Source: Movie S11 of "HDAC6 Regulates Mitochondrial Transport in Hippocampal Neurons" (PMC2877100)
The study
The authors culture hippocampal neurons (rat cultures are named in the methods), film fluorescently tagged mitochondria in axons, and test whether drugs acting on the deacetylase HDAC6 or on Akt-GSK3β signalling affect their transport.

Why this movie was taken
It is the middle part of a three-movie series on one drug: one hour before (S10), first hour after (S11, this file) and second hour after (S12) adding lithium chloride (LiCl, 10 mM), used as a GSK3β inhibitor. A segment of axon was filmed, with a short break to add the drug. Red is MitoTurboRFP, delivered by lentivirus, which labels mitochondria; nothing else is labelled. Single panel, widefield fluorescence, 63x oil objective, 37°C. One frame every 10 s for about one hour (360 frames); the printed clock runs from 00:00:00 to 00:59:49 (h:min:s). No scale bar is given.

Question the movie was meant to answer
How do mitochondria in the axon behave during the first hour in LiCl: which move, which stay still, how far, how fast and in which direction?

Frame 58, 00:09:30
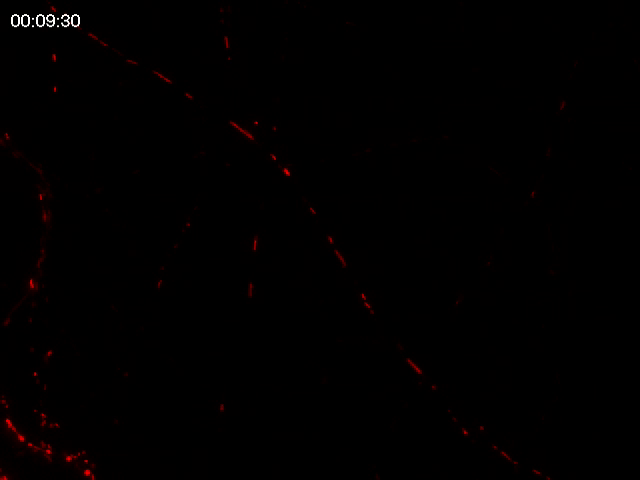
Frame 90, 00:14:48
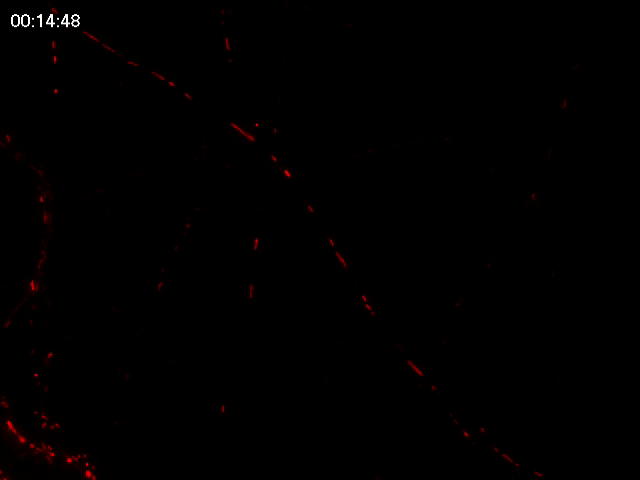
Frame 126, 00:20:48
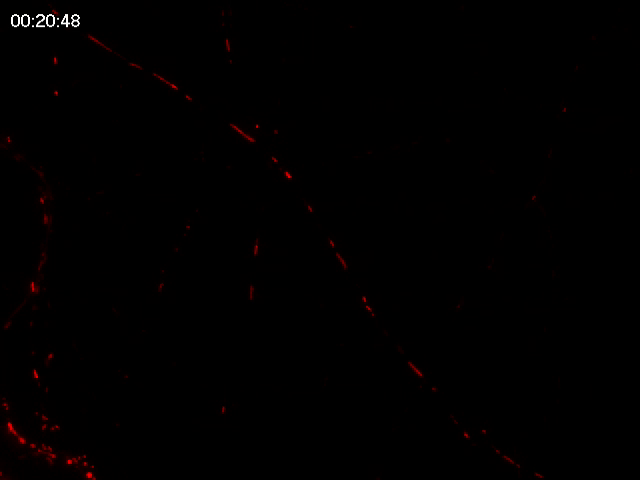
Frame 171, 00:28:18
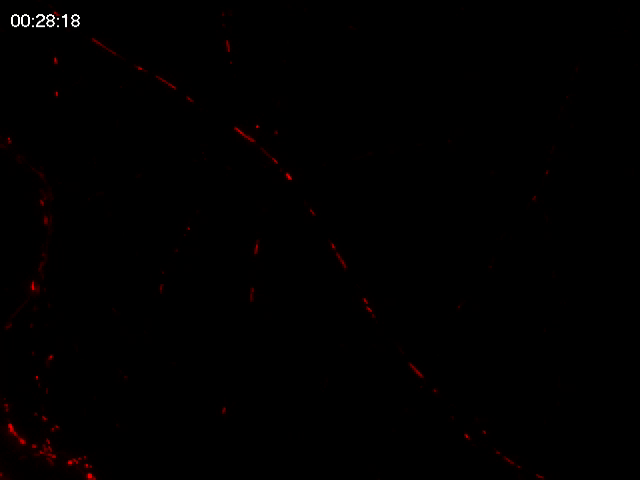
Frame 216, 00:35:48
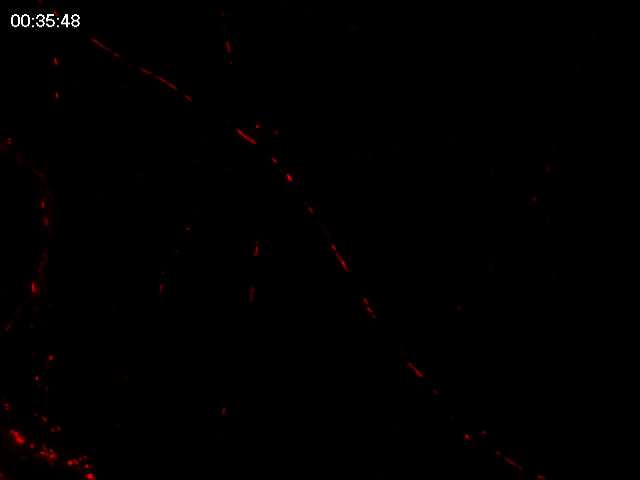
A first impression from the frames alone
Abrupt, irreversible beading of mitochondria in one bundle while the rest of the culture looks normal. Seen: long, partly continuous mitochondrial threads become a row of rounded, brighter beads between about 07:00 and 08:00 and never return to threads. Main-axon mitochondria in the same bath keep their rod form. Established: calcium overload, depolarisation or focal neurite degeneration can round or fragment mitochondria within minutes. Inference: one cell or neurite crossed a threshold on its own. A bath-wide LiCl effect would need that neurite to be unusually sensitive (for example a dendrite rather than an axon, or an already stressed cell). The speed and the lack of recovery resemble a switch more than gradual decline.

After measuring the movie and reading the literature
Mitochondrial threads snap to beads, probably before drug
In one bundle at the edge of one film, long mitochondrial threads break and some pieces shorten into bright beads about seven and a half minutes in; the file is identical to the "before lithium" movie and looks like the paper's before-lithium kymograph, so lithium is probably not the cause.

The first reader is right that a crowded bundle at the lower left edge changes suddenly and does not recover. The evidence is one bundle in one recording, and no movie opened repeats it independently. The tests that would name a cause (calcium, potential, cytosolic fill, compartment marker, vehicle) cannot be run on this file.

What is seen is a sequence of breaks followed by partial collapse. Long threads run through the bundle until about frame 26. A gap appears at frames 27-31 and widens; a second opens at frames 42-43. Between frames 45 and 48 two of four measured segments shorten and brighten. The right one goes from 25.6 to 20.9 px with total signal near 11,000, so its material is packed more tightly. The upper-left one goes from 55.7 to 42.1 px; its signal rises 18%, probably as thread is drawn in from outside the image. A third segment shortens gradually and mostly earlier, and the fourth hardly changes. The number of separate objects rises only slightly. Drift is at most 0.1 px, and main-axon rods look unchanged, so focus or motion does not explain it. Threads do not return here, and the next movie starts beaded.

The drug link is weak on the record. All 360 frames of S11 are identical to S10, the "before LiCl" movie. One posted file is misplaced. A kymograph from this file resembles the "Before LiCl" panel of Fig 3A in slant, retrograde track and anterograde tracks, and not the "1st hr" panel. This match is by eye. One measurement leans the other way: the file's end correlates with the start of S12 at 0.694, above the 0.62-0.63 at a similar lag within this file, though S12 itself gives 0.743. I put recording before lithium at about 85%.

The other part of the reader's idea, that one neurite or cell crossed a threshold on its own, is plausible but untested. Calcium overload, light damage, injury, retraction or ordinary fission could each be involved, and the compartment is unknown. Rapid beading from red-light excitation and calcium is published; there tubules stay continuous and may recover, whereas here gaps open and persist.

Fig 3, the figure showing this experiment, does not plot the bundle, and the passages read do not describe it. The finding is an ordinary single event. The more useful result is that S10 and S11 as posted cannot serve as a before/after pair.

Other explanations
Likelihoods below are for separate questions and overlap; they are not meant to add to 100%.
1. LiCl acting on a sensitive neurite. For: the S11 label; slight adjacency to S12. Against: same file as S10, kymograph resembles "before". About 10%. Even if the file were post-drug, cause would be unshown.
2. Phototoxicity. For: red-excitation beading is known and this bundle is the brightest. Against: main axon looks unchanged under the same light; published pearling keeps membranes intact and reverses when light stops. Illumination never stopped here, so reversal is untested. About 25%.
3. Continuous pearling from calcium or osmotic tension. For: speed. Against: gaps and end shortening, but a thin link below detection cannot be excluded. About 15%.
4. Neurite breakage or retraction carrying mitochondria. For: ends recoil. Against: small neighbouring mitochondria hold position. No cytosolic fill, so not excluded. About 15%.
5. Ordinary fission. For: the first gap and the gradual mid segment fit it. Against: two pieces compact within 40 s. About 25%.
6. Focus or drift artefact. Against: local onset, drift at most 0.1 px, steady signal in the right piece. Under 5%.

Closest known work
Nearest opened: PMC11853634 (passages read): red-dye phototoxicity makes fibroblast mitochondria into pearl necklaces within seconds to tens of seconds. Same: speed, red excitation, widefield. Differs: fission-restricted fibroblasts, dyes rather than RFP, intact membranes, reversible.
PMC13627768 (passages read): pearling review; calcium entry can bead tubules within seconds. Differs: contour stays continuous there; here gaps open.
Not opened, abstract only: PMC10998583, tensile force drives fission of thin mitochondrial tails; PMC4802380, shortening and re-elongation of single neuronal mitochondria; PMC6148003, polybrene causes calcium-dependent neuritic beading and fragmentation.
Left as new: only the order within this one bundle (gaps first, then compaction of two pieces, lasting). The identical S10/S11 files are a record problem, not biology.

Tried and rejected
Focus or drift artefact: rejected. Bath-wide step: rejected. S10 as before-drug control: unusable, identical to S11. Correlation with S12 to place the file in time: 0.694, slightly against my placement and undecided. First kymograph path partly missed the axon, a refit returned nothing, a second refit worked. High tile scores in S12 (13.1) and S2 (12.8) rise from low signal and are probably arriving mitochondria, not inspected one by one; so a score of this size alone is not specific for beading. Component counts in the bundle barely change (15-18 before, 17-20 just after), so fragmentation by count is weak; shape, gaps and compaction carry the claim.

